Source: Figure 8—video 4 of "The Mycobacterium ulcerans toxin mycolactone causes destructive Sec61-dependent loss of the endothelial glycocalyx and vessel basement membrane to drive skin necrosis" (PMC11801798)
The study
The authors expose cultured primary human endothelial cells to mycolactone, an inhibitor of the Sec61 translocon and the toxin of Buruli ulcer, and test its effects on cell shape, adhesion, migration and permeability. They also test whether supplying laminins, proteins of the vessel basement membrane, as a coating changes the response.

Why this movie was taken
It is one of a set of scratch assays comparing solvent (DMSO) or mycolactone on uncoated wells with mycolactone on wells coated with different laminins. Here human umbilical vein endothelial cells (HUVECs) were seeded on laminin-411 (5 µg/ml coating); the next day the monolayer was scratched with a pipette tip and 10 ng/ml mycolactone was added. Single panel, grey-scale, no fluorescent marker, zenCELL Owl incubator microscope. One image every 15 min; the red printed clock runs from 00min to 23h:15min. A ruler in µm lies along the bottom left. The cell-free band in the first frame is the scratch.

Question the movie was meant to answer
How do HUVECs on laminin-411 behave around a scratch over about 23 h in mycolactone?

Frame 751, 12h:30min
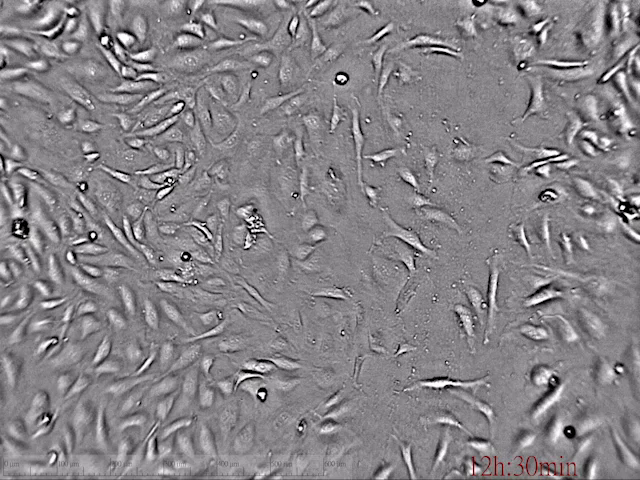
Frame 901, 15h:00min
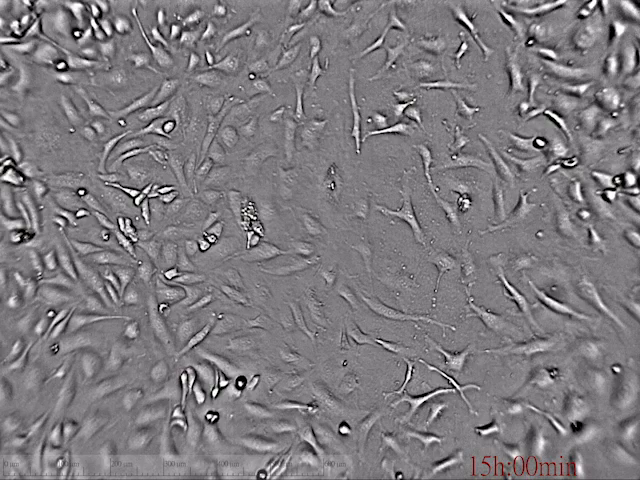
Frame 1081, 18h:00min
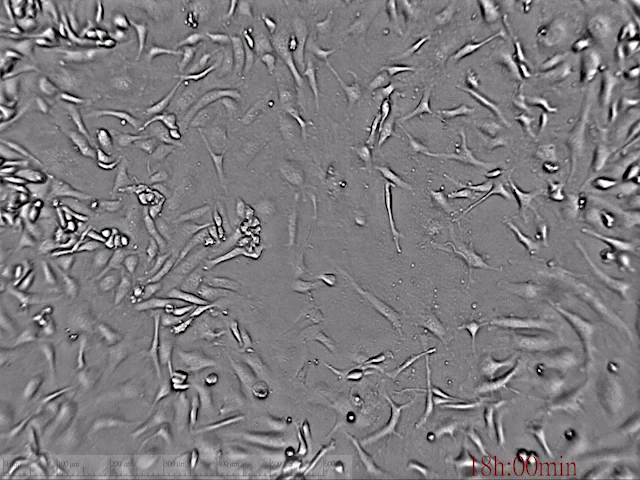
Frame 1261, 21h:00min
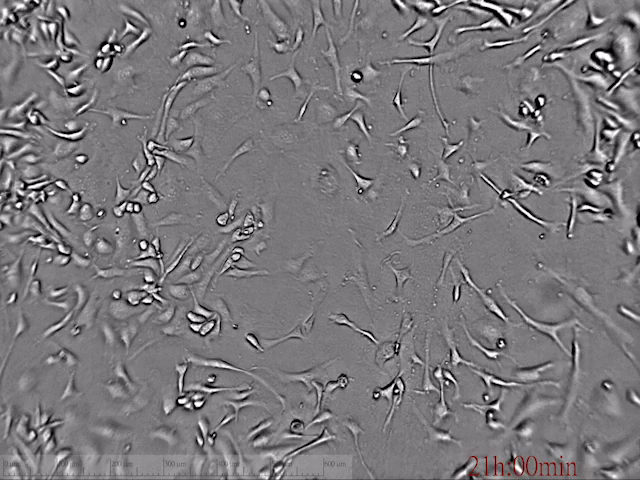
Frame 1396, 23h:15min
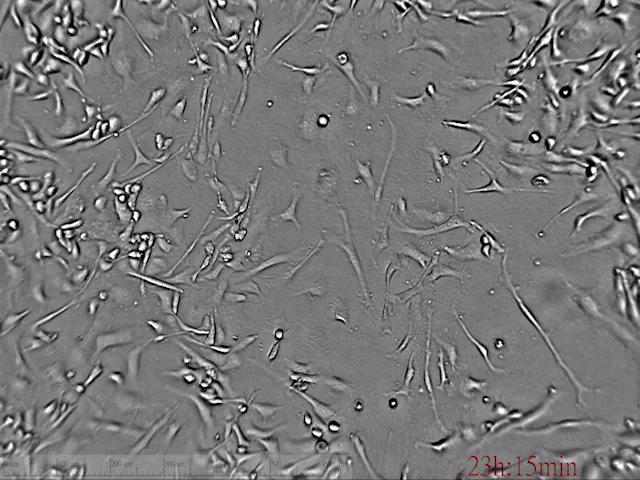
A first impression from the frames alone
A contracted cell cluster stays pinned in place for over eleven hours and neighbouring cells align toward it. Seen: the cluster that forms at 11h:45min is still within a few tens of µm of the same place at about 22h:30min, and probably at 23h:15min, while nearby cells crawl much further. From about 18h to 22h bundles of slender cells run between it and a second contracted group, with bare-looking surface on the wound side. The notes record persistence and shape change but not the fixed position or the convergence. Inference: the monolayer may break down by condensing around a few anchored contractile foci, like a film dewetting, rather than by every cell letting go independently. A cluster held in place while neighbours are pulled in implies locally strong matrix adhesion or a balanced tug from all sides. Alternatively it is a dead clump stuck to the surface.

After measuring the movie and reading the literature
Long-lived cell knot, without neighbours aligning toward it
In one movie of toxin-treated vessel-lining cells, one knot of rounded, still-moving cells stayed within a few tens of micrometres for about nine hours before breaking up, but its neighbours were not measurably aligned with it or steadily drawn in.

The mechanism proposed came out unsupported: neighbours are not measurably aligned with the knot and inflow is not sustained. Tension, adhesion and viability cannot be tested from this movie. What stands is narrower: 1 knot in 1 movie, held for about nine hours.

The image field hardly moves after 11.75 h, so this is not stage drift. From 11.75 to 21 h the knot's centre wanders within 22 by 36 µm. Followed from 15.5 h it has the lowest rms excursion of 25 textured objects, though one object has a smaller net shift and several are close. Its interior moves more slowly than its surroundings.

Clumped material left by the scratch lies in this place from the first frame. At 9-11.5 h the bright object slides about 100 µm along the edge while several slender cells gather with it. From about 20.75 h the knot splits, its textured area falls to less than half, and at 23.25 h two small groups and slender cells remain. So it is neither fixed from the start nor intact for over eleven hours.

It is probably not a dead lump: outlines and apparent membership keep changing. Individual dead members cannot be ruled out.

From 10 h, cell orientation in the near ring stays at the 8th-66th percentile of random points and tends to tangential at 17-20 h; the same measure returns 0.98 for a synthetic star. Exceptions in favour of the claim are a radial value at 9 h, before formation, and a weak tissue-side lean after 21 h, as the knot breaks up. Inward movement reaches the 4th-9th percentile in three of twelve comparisons (inner ring at 10-11.75 h and 15.5-18 h, outer ring after 21 h) but is absent in the inner ring at 11.75-15.5 h and 18-21 h. A bundle visible by eye at 18-21 h does not amount to convergence.

Similar knots were seen in 2 of 3 other mycolactone movies, one each, and none in the DMSO movie. Neither of those two shows a debris pile beforehand, so a scratch-debris seed is specific to this movie at most.

The simplest reading, inferred at about 55%, is that toxin-treated cells sometimes retract and round in small groups and crawl little once rounded. The source paper, the nearest opened, reports rounding, elongation and random migration after about 7 h; the passages and figures read do not describe clumps. Sheet-to-cluster transitions are known in smooth muscle (PMC10008632, opening only). This is a modest new case of a known kind.

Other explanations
1. Anchored contractile focus with film-like dewetting, about 15%. For: it stays in place, surrounding cover thins, a bundle is seen at 18-21 h, inflow at 10-11.75 h and 15.5-18 h (7th and 4th percentile) and in the outer ring after 21 h (9th). Against: orientation is not radial from 10 h and is tangential on the wound side; no inflow at 11.75-15.5 h, nor inner-ring inflow at 18-21 h; it slid about 100 µm before settling. Force was not measured.
2. Dead clump stuck to the surface, about 6% for the whole clump. For: it contains debris and a dark speck. Against: changing shape and apparent membership, break-up, slender cells at the site at the end; the paper says toxin-driven death is minimal before 72 h. No viability dye; single dead members are not excluded.
3. Clump riding on or tethered to flat spread cells that move little, about 18%. For: pale flat cells are visible beneath and beside it. Against: outlines too faint to follow.
4. Matrix step at the scratch line holds the cells, about 6%. For: it lies near the original edge. Against: the laminin-511 knot lies well inside the sheet, and this one slid along the edge before settling.
5. Stage drift or repeated frames: excluded for the position. The file repeats each image about 15 times; one image per clock step was used.

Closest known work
Nearest paper opened: PMC11801798 (source). Same toxin and cell types; reports rounding, elongation, random migration and detachment. Left as new: a few rounded cells can stay together as a knot in one place for about nine hours and then come apart (1 knot measured, 2 more by eye). Not opened, titles and openings only: PMC10008632, smooth muscle sheets become 3D clusters after contractile forces open a hole; similar outcome, other cell type, contractility shown there but not here. PMC8514103, oncogenic RAS turns an epithelial monolayer into a compact 3D aggregate; different trigger and cells. PMC4125307, mycolactone changes cytoskeleton proteins in L929 fibroblasts. PMC8846541, mycolactone-driven vascular dysfunction in Buruli ulcer lesions.

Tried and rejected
Tests the claim needs but that cannot be run here: viability dye, VE-cadherin and vinculin stains, traction force, laser cutting, ROCK inhibition. A speckled object as a fixed fiducial failed (scores mostly 0.2-0.5); whole-field registration was used. Dense optical flow gave no output; block matching with a synthetic contraction control replaced it. Radial order in two rings, a half and four quadrants: no sustained convergence. Inflow to the second group was unremarkable after 10 h (17th-82nd percentile) but -5.7 µm/h (12th) at 8.5-10 h. The persistent-site map was not used as a knot count because it includes laminin-511 debris. On rechecking, an earlier count of 26 comparison objects was corrected to 25.

